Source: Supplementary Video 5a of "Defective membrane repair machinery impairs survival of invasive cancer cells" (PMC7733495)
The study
The authors ask how cultured human MDA-MB-231 breast tumour cells, an invasive line, respond to damage of their plasma membrane, and whether annexin proteins play a part. They damage the membrane with a laser or let cells migrate on collagen I fibrils.

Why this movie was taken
It is part of the basic description of how unmodified MDA-MB-231 cells (no annexin knock-down) respond to a laser injury. The cell sits on a glass coverslip in D-PBS with 2 mM calcium and FM1-43 (green), a lipophilic dye that does not cross intact membrane; green signal inside the cell reports dye entry. A 1 µm × 1 µm area of membrane is irradiated once with a pulsed 820 nm laser at 110 mW, near the start. Single panel, one confocal fluorescence channel, no printed clock or arrow in the two frames seen. Frames are about 1.3 s (methods) or 1.6 s (legend) apart; the figure follows the cell to 120 s after irradiation. Field width 90 µm; playback 5 frames per second.

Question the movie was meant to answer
After the laser injury, how does the green signal change over time, and where in the cell?

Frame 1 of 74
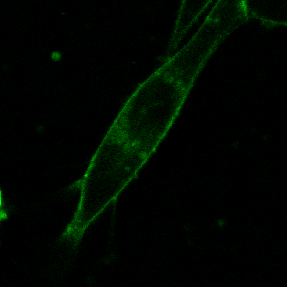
This MDA-MB-231 cell is walled off by its plasma membrane, a lipid bilayer that keeps millimolar calcium outside and submicromolar calcium inside. FM1-43 inserts into the outer leaflet, where it fluoresces strongly, but it cannot cross an intact bilayer. A hole would let dye reach the large pool of internal membranes (ER, nuclear envelope, vesicles), so the interior would brighten from the wound inward. Calcium would enter by the same route; in other cells it triggers repair, including the recruitment of annexins, which bind acidic phospholipids. The laser is about to test whether this cell can reseal, which should show as dye entry that slows and stops rather than continuing.

At present the membrane appears intact: FM1-43 traces a thin, continuous outline around the spindle-shaped cell and its fine adherent extensions, while most of the cytoplasm stays dark. The darkest oval, mid-cell, is probably the nucleus. Weak, patchy signal at both ends of it probably comes from dye taken up by endocytosis into perinuclear vesicles, and sets the baseline for judging later entry. Neighbouring cells touch or lie close to the upper end and are likewise labelled mainly at their edges. No injury is visible yet.

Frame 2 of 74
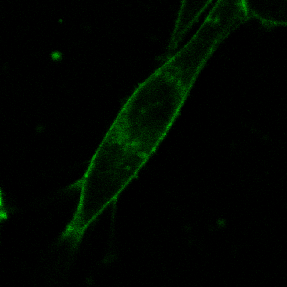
The cell still holds its barrier: over this interval of roughly 1.5 s, FM1-43 stays in the continuous plasma membrane outline and no part of the interior brightens beyond frame-to-frame noise. The perinuclear patches keep essentially the same places and strength, with only slight shifts in the small spots, which could be vesicle movement or noise. The probable nucleus stays dark, and the cell's width and its thin adherent extensions are unchanged.

This steadiness tells us that any background uptake, such as endocytosis, is too slow to matter on this time scale, so a rise within a few frames would have to come from a breach. Either the laser has not yet fired, or any hole has not yet let in enough dye to detect; the first is more likely, because FM1-43 usually lights up internal membranes next to a wound within seconds.

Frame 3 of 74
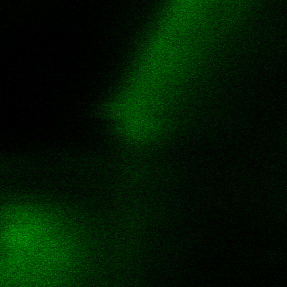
The cell is probably being targeted or irradiated now, and its barrier cannot be read while that happens. The whole-cell view disappears: the opposite flank, the dark nucleus and the neighbours' edges are gone, and FM1-43 shows one broad oblique band with a separate diffuse mass beside it. Simple loss of focus would leave a smeared version of the whole cell. A view narrowed to a few micrometres around the target fits better, with the band being one stretch of flank membrane and the mass probably the adherent extension that leaves it. This laboratory's protocol confines the irradiating scan to a 1 µm × 1 µm area (PMC7409186), but a focus change cannot be fully excluded.

On either reading, the broad signal is not dye filling the cytoplasm and the missing cell ends are not retraction. If the laser has fired, calcium would already be flowing in down its steep gradient, and in muscle cells annexin-A6 reaches a wound within seconds (PMC7409186). The test is whether the whole cell, once visible again, shows a local and persistent FM1-43 rise above the perinuclear baseline.

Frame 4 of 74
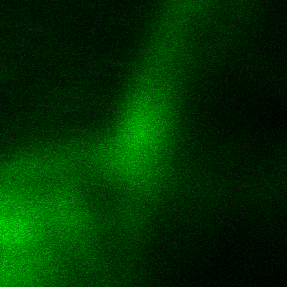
The cell is probably still under irradiation, and its barrier as a whole remains unreadable: FM1-43 strengthens over this roughly 1.5 s, but neither the nucleus nor the opposite flank returns. If the view is the narrow target area, the signal is brightening most at a node on the flank membrane, where the band meets the diffuse mass that is probably the base of the adherent extension. Labelled membrane gathering or folding at the target would do this, and so would dye reaching membranes just inside a new hole.

The separate mass brightens too, so a change in focal plane or detection could contribute, and the increase alone does not prove a breach. FM1-43 is held up by the first internal membranes it meets, so early entry should be confined to the wound, but neither entry nor resealing can be timed from this interval.

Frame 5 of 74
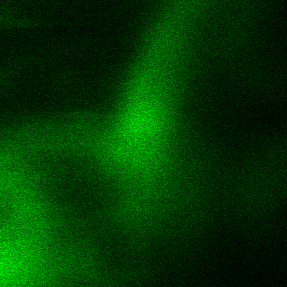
The cell's overall membrane state is still hidden, but the target membrane is probably still changing under the laser. Over this roughly 1.5 s the FM1-43 signal at the node on the flank strengthens a little, and a fainter band joins it to the neighbouring mass, with a darker gap between band and flank. If this is a magnified view of the target, that branched pattern fits a stretch of plasma membrane with its adherent extension leaving it, so the shifts are of a micrometre or less and plausible for a membrane being disrupted or folded. If it is instead a defocused whole cell, the same shifts would span several micrometres, too far for an attached cell to move in under two seconds.

Any repair would probably be starting now: calcium entering through a hole could draw annexins to the wound edge, but they are unlabelled here. The stronger signal is not yet evidence that dye has entered the cytoplasm.

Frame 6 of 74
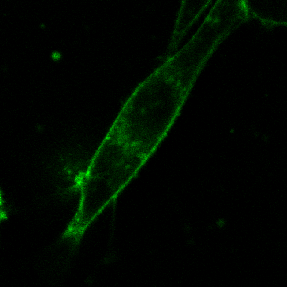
The cell has now been wounded on its flank, between the nucleus and the narrow tip, at the base of the thin adherent extension that left the membrane there before injury. An intense, irregular FM1-43 cluster about 3 µm across now bulges outward, and beside it the plasma membrane line is interrupted: signal falls off over a micrometre or so between the bright end of the outline and the rest of the flank. Faint spots and haze reach several micrometres outside the cell, so some labelled membrane has probably been expelled or torn away.

Dye entry has just begun. Membranes immediately inside the wound are already about twice as bright as before injury and the narrow tip has gained, but cytoplasm a few micrometres farther in is still mostly dark, the probable nucleus is unchanged and the perinuclear patches are near their baseline. The hole has therefore either opened very recently or is small. Calcium would diffuse in faster than membrane-binding FM1-43, so unlabelled annexins could already be gathering at the rim.

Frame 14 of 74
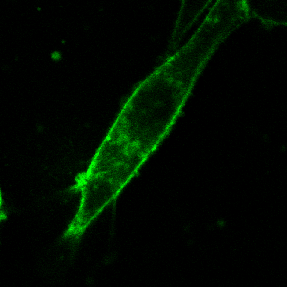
The cell is leaking FM1-43 through its wound while it bridges the gap in its outline. Over these roughly 10-13 s labelled membrane fills the break, until a bright line is continuous across it. This fits membrane being drawn or fused into the hole, though dye staining of membrane already there would look similar and a continuous line does not prove a seal.

Dye meanwhile spreads inward from the wound: a streak lengthens to several micrometres, then the patchy network between wound and nucleus roughly triples in brightness and joins the perinuclear patches. These are probably ER and vesicles binding dye as it passes. The narrow tip gains nearly as much as the network, whereas the pocket just below the wound gains about half as much and the probable nucleus stays dark.

The injured cell's outline also brightens, while the neighbours' edges do not, which argues against a general gain in signal; dye reaching the inner leaflet or vesicle fusion could explain it. The outer haze clears as ejected material disperses. A first small bulge, about 2 µm, appears on the opposite flank beside the nucleus. Annexins may be gathering membrane at the wound, but they are unlabelled.

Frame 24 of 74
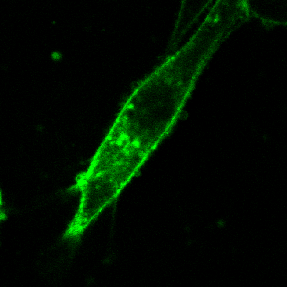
FM1-43 is still accumulating in the wounded cell, but the site of fastest gain moves from the wound to membranes beside the nucleus. Over these roughly 13-16 s the perinuclear patches, nearly 20 µm from the injury, sharpen into bright spots and gain faster than before, and another spot appears along the nuclear flank. The network between them and the wound still brightens by more than half, though at a slower rate than just after injury. The narrow tip also fills strongly, while the pocket below the wound lags and the probable nucleus stays dark. The perinuclear spots are probably Golgi or endosomal membranes, which bind dye arriving through the cytoplasm; calcium-triggered endocytosis could also contribute. A narrowing hole or filling of the nearest binding sites could slow the gain near the wound, so closure is unproven.

At the wound, the cluster resolves into a hollow, ring-like membrane about 2 µm across on a dense base, probably a bleb or vesicle capping the site, with the labelled extension beside it persisting. On the opposite flank the small bulge beside the nucleus grows from about 2 to 3 µm, perhaps where calcium or swelling has loosened the membrane from its actin cortex.

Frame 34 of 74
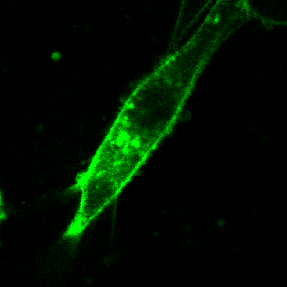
The wounded cell is still gaining FM1-43, at about two thirds of the previous interval's rate, and mainly in its wounded half. Over these 13-16 s the perinuclear spots stay in place and become fuller, the network between them and the wound gains by roughly a quarter, and the narrow tip keeps filling. The outline beyond the nucleus hardly brightens, so this is not a general gain in signal, and the probable nucleus remains dark. A narrowing hole would slow entry in this way, but so would filling of the available membranes and the brightest spots reaching the top of the recording range. A continuing leak, redistribution of dye already inside, or endocytosis could each supply what is still being added.

At the wound, the ring-like membrane stays attached while its base grows denser, consistent with a plug of gathered membrane; annexins could be holding it together, but they are unlabelled.

On the opposite flank beside the nucleus, the bulge enlarges into a thin-walled bleb about 4 µm across. Cytoplasmic pressure is probably pushing out membrane that has detached from the actin cortex, well away from the wound.

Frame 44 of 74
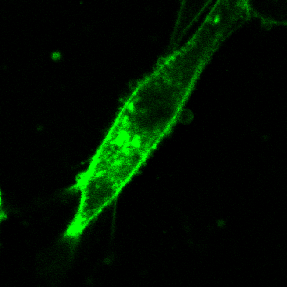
The wounded cell has not stopped gaining FM1-43, about 50-65 s after wounding. Over these 13-16 s its total signal rises almost as much as in the interval before, and where membranes are not yet at the top of the recording range the rise has not slowed. The network toward the wound gains roughly another seventh, and the perinuclear spots and the narrow tip, now largely saturated, can only appear to level off. The pocket below the wound changes little, while the nuclear area, still dark, begins to brighten faintly. Entry is slower than just after injury, as a smaller hole would make it, but these images do not show that the barrier has closed: a residual leak, redistribution of dye or endocytosis could sustain the gain.

At the wound, the dense membrane cap and its ring hold their shape and place, as expected of a stable plug rather than a tear that is still widening.

The bleb beside the nucleus grows to about 5 µm, and small bulges on the wounded flank above the nucleus become more distinct. The cortex there has probably not yet rebuilt enough actomyosin to pull them back.

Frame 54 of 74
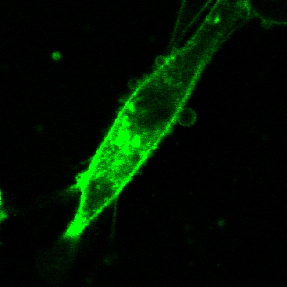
The wounded cell is still taking up or redistributing FM1-43 65-80 s after injury, more slowly but without a plateau. The network toward the wound brightens by about another eighth, the edges of the saturated perinuclear patches spread and merge, and the nuclear area gains faintly while remaining comparatively dark. The narrow tip is already among the brightest parts of the cell; only the pocket between it and the wound stays dim. No separate dye front leaves the injury, so the gain could come from a small leak, slow exchange between internal membranes or endocytosis, and complete resealing is not shown. The membrane cap and the adjoining extension keep their place and form, so the possible plug, perhaps supported by annexins, does not widen or detach.

Pressure in the cytoplasm is probably inflating the cortex-poor bleb beside the nucleus, which widens gradually from about 5 to 6 µm. Its clearer rim and dark lumen fit a thin membrane around organelle-free fluid, although part of the sharpening could come from its widest section entering focus. A smaller bleb above the nucleus on the wounded flank also becomes a distinct ring, about 3 µm across. Neither retracts, so the cortex beneath them has apparently not recovered.

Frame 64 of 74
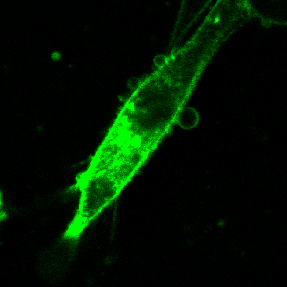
The wounded cell's FM1-43 signal still creeps upward about 77-94 s after injury, so its barrier cannot be called closed from these images. The network toward the wound gains only a few per cent, but less saturated parts of the cell together keep brightening at nearly the previous pace, and the area over the nucleus gains by about a fifth. The brightest perinuclear spots merge further at the top of the recording range. The cap and ring stay in place with no new dye front, which fits a sealed wound or a very small leak. FM1-43 glows only in membrane, so the dim nucleus and the pocket just below the wound may simply contain little membrane, and are weak evidence against dye entry.

The bleb beside the nucleus keeps inflating steadily, from about 6 to 7 µm, and the smaller one above the nucleus widens to about 3.5 µm. A bilayer stretches only a few percent before rupturing, so the roughly one-third larger surface probably draws lipid through the neck from folds or the neighbouring membrane. In other cells, rapid reassembly of the actin cortex accompanies bleb retraction (PMC7817837); here that brake apparently has not yet taken hold.

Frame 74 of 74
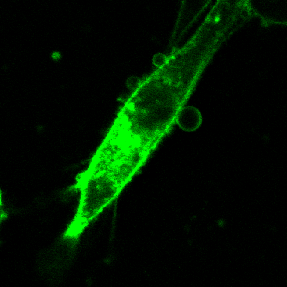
The wounded cell ends the movie still gaining a little FM1-43, roughly 90-114 s after injury, so its resealing is suggested but not shown. Over this last interval its total signal rises at less than a fifth of the rate just after injury: the network and the nuclear area brighten slightly, the perinuclear patches merge further in saturation, and the end beyond the nucleus, though brighter than before injury, stays dim. The cap, ring and extension remain in place. Overall, dye entered at the wound, spread to the network, the narrow tip and the membranes beside the nucleus, and then slowed gradually rather than stopping. A closing hole, filling of the available membranes and saturation could each produce such slowing, and a small leak, redistribution or endocytosis could supply the remaining gain.

The bleb beside the nucleus swells from nearly 7 to nearly 8 µm and shows no retraction. Its rim stays well labelled rather than thinning, which supports lipid flowing in through the neck, although dye is still being added to membranes. Cytoplasmic pressure probably still drives it, with the cortex beneath not rebuilt. Whether annexins built the plug cannot be judged here, since they are unlabelled.

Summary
An intact plasma membrane excludes FM1-43, so at first it labels mainly the cell outline, with dim perinuclear signal. A breach exposes internal membranes to dye, and calcium entering the same way should trigger repair. The cell was stable in frames 1-2. Frames 3-5 (about 3-6 s) lose the whole-cell view, probably because imaging narrowed to the irradiated spot. By frame 6 (7-8 s) the outline was interrupted at the base of a pre-existing extension, with a membrane cluster bulging outward.

By frame 14 (17-21 s) labelled membrane spanned the break, and dye had spread inward to membranes between wound and nucleus. Perinuclear spots and the narrow tip then filled strongly. The signal rose ever more slowly but did not plateau before the end (95-117 s), while the cap stayed in place and blebs grew. The cell kept its shape; complete resealing is not shown by the dye alone.

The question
The movie answers this partly. FM1-43 rises first at the wound (frame 6), then in the network inside it and the narrow tip (frame 14), then strongly beside the nucleus (frames 24-44), and further everywhere by frame 74. About half of the whole-cell rise is reached by frame 24, 78% by frame 44 and 95% by frame 64. The strong rise is confined to the wounded half; the nuclear area, the pocket below the wound and the far end rise modestly, and neighbouring cells do not change. The first seconds of entry are missing and saturation hides late gains in the brightest parts.

The authors present this cell as one that reseals. In related work, control MDA-MB-231 cells level off after about 60 s on average (PMC10719157). This cell slows without levelling, and the companion cell presented as not resealing follows a fairly similar relative time course (42%, 71% and 89% at the same frames). The curve's shape here therefore cannot establish closure: a residual leak, redistribution or endocytosis could explain the late rise. Annexin involvement cannot be judged.

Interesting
1. The cell forms blebs far from the wound, and one beside the nucleus grows from about 2 µm (frame 14) to 4 µm (frame 34) and nearly 8 µm (frame 74) without retracting. Calcium may weaken membrane-cortex attachment, or swelling may raise pressure. The growth is certain, the cause is not. Test with F-actin and ezrin reporters, calcium imaging, blebbistatin and changed osmolarity.

2. The cell loads dye unevenly: perinuclear clusters and the narrow tip become intense while the pocket between tip and wound stays dim. This may reflect membrane density, or endocytosis and vesicle traffic. I am confident of the pattern, less of the mechanism. Test with ER, Golgi and endosome markers, and by washing out or quenching external dye after injury.

3. The wound keeps a membrane cap, and the gap beside it fills within about 10-13 s of frame 6. A ring-like structure is clear in the cap by frame 24 and persists. This could be a repair plug, a bleb awaiting shedding, or debris held on the earlier extension. A membrane cluster also persists at the wound of the companion cell presented as not resealing, so a cap alone is weak evidence of repair. Test with tagged annexins and ESCRT-III, longer imaging, and correlative electron microscopy.

